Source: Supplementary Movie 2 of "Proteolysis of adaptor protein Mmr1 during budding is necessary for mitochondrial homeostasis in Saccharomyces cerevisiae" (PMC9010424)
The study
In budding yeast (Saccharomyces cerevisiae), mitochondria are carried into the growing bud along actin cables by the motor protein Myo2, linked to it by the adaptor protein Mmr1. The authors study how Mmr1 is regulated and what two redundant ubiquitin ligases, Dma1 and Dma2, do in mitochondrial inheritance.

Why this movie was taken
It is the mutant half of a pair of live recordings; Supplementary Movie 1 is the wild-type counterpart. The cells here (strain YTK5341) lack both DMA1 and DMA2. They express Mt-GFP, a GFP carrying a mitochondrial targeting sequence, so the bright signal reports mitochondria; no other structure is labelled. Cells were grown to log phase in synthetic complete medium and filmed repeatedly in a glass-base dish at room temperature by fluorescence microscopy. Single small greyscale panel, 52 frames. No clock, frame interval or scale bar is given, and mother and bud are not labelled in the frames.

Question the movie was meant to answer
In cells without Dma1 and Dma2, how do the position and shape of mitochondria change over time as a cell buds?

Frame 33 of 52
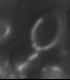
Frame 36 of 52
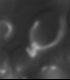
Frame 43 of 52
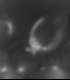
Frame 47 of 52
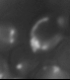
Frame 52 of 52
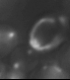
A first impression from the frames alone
Mitochondria already delivered to the bud return through the neck and end as a dense body in the mother. Seen: the bud's Mt-GFP forms a wedge, then a V, at the neck by frames 34-36. The bud-side protrusions shorten from frame 40 to 49 while a bright mass grows on the mother's side. By frame 52 only a faint dot near the neck and a distal dot remain in the bud. Known: retention on Myo2 through undegraded Mmr1 predicts movement from tip to neck, and some return to the mother is reported for this mutant. Inference: neck targeting alone does not explain why the material ends on the mother's side rather than evenly on both. A mother-side anchor, the mother's continuous tubule, or Myo2 pulling from that side could bias it. A daughter left with so little would be a real partition error.

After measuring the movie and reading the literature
Daughter's mitochondria slide back into the mother cell
In the one mutant yeast cell filmed live, most of the mitochondrial signal delivered to the bud moves back to the neck and ends on the mother's side, an outcome the authors' own 2024 review already describes for this mutant.

The deciding tests cannot be run on this file: no photoconversion, no z-stack, and no Myo2, Mmr1 or septin marker in this cell. What follows is one event in one mutant cell.

Budding yeast must release mitochondria once they reach the bud. Without Dma1 and Dma2 the adaptor Mmr1 persists, and the authors report that mitochondria stack at the bud tip and then return to the neck.

Seen in 1 of 1 live mutant cell: about half the measured mitochondrial signal sits in the bud at frames 24-30. A mother tubule reaches the neck, a thread joins it to the stack at frame 31, and a wedge arrives at the neck by frames 34-35. The mass straddles the neck until about frame 41 and then lies on the mother's side. From frames 24-30 to 47-52 the bud loses 8,646 units and the mother patch beside the neck gains 8,193; bud share falls from 0.51 to 0.14. The fall appears in all 60 combinations of threshold, neck position and axis tested, the weakest being 0.55 to 0.35.

Some measurements go against a pure transfer. By frames 36-38 the neck patch had gained 6,121 while the bud had lost 3,829, and total signal was up 16%. The mother's right arm also shortens later, though two regions drawn over it disagree on how much is lost. Mother material or a focus change probably adds to the mass.

In the one live wild-type cell a bright neck mass also forms, but on the bud side, with bud share near 0.8. One fixed mutant neck stack is daughter-sided, so mother-side sorting is not universal.

The source shows this same cell in Fig. 3d and Supplementary Fig. 3. The DIC merge puts the final mass within the mother outline, but the caption says bud neck. Figs. 5 and 6 score stacking only. The 2024 review PMC10887072 states the outcome: returned mitochondria are sometimes sorted into the mother, leaving a shortage in the daughter. The finding is therefore real but already known. What is left is a measured course for one cell.

Cause is inferred. Retained Myo2 would explain travel to the neck, supported by co-localisation in other cells and by stacking in the Mmr1 S414A mutant, but not the choice of side. Rejoining the mother's tubule just before the return is a lead from one event. A mother-side anchor has no support here, and daughter viability is untested.

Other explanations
1. The mother's own tubules gather at the neck. For: early neck gain exceeds bud loss (6,121 against 3,829), and the mother's right arm visibly shortens in frames 40-46, with one box falling from about 6,000 (frame 39) to 3,586 (frame 46). Against: a wider right-side region falls only from 5,635 to 4,452 (frames 39-41 to 42-44) and ends slightly higher than it began (4,643 to 5,159); about 75% of the neck gain precedes that shortening. Probably contributes; 20-25% that it is a major part.
2. The bud's share left the focal plane. Against: diffuse bud signal falls and the wedge is followed frame by frame. No z-stack; about 8-10%.
3. Recoil or pull through the mother tubule after reconnection. For: thread at frame 31, departure by 32-34. Against: one event, no tension or fusion readout. About 20% as a contributor.
4. Mother-side anchor (Num1/Mfb1-like). No evidence here; Mfb1 acts at the mother tip distal to the bud (PMC4742906, abstract only). About 10%.
5. Rotation or drift. Landmarks stable; under 5%.

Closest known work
Nearest: PMC10887072 (2024 review by the same field, opened): in dma1 dma2 cells, 'Sometimes, mitochondria that move back to the bud neck are sorted into the mother cell after septum formation is completed, resulting in excess mitochondria in the mother cell and, conversely, a shortage in the daughter cell.' Same mutant, organelle and outcome. Left as new: only a measured time course for one cell and the order thread, then return. The review places sorting after septum formation; septum state is not visible here.
PMC9010424 (source, opened): same cell, described as return to the neck.
PMC9173699 (2022 commentary, opened): backward movement as passive drag by Myo2.
PMC10377308 (opened): vacuoles and peroxisomes misplaced at the neck in dma1 dma2; different organelles.
PMC4742906: abstract only.

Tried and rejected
Saturation, fade and drift rejected. Neck placement, axis angle and threshold rejected as the cause: fall seen in 60 of 60 settings. Out-of-focus bud material unlikely but not excluded. An earlier statement that bud loss mirrors neck gain throughout was dropped: it holds at the end points, not in frames 31-38. The earlier 'mother is flat' statement was narrowed because two right-side regions disagree. Micrometre distances are not given because the 5 µm bars in Fig. 3d and Supplementary Fig. 3 implied different pixel sizes.

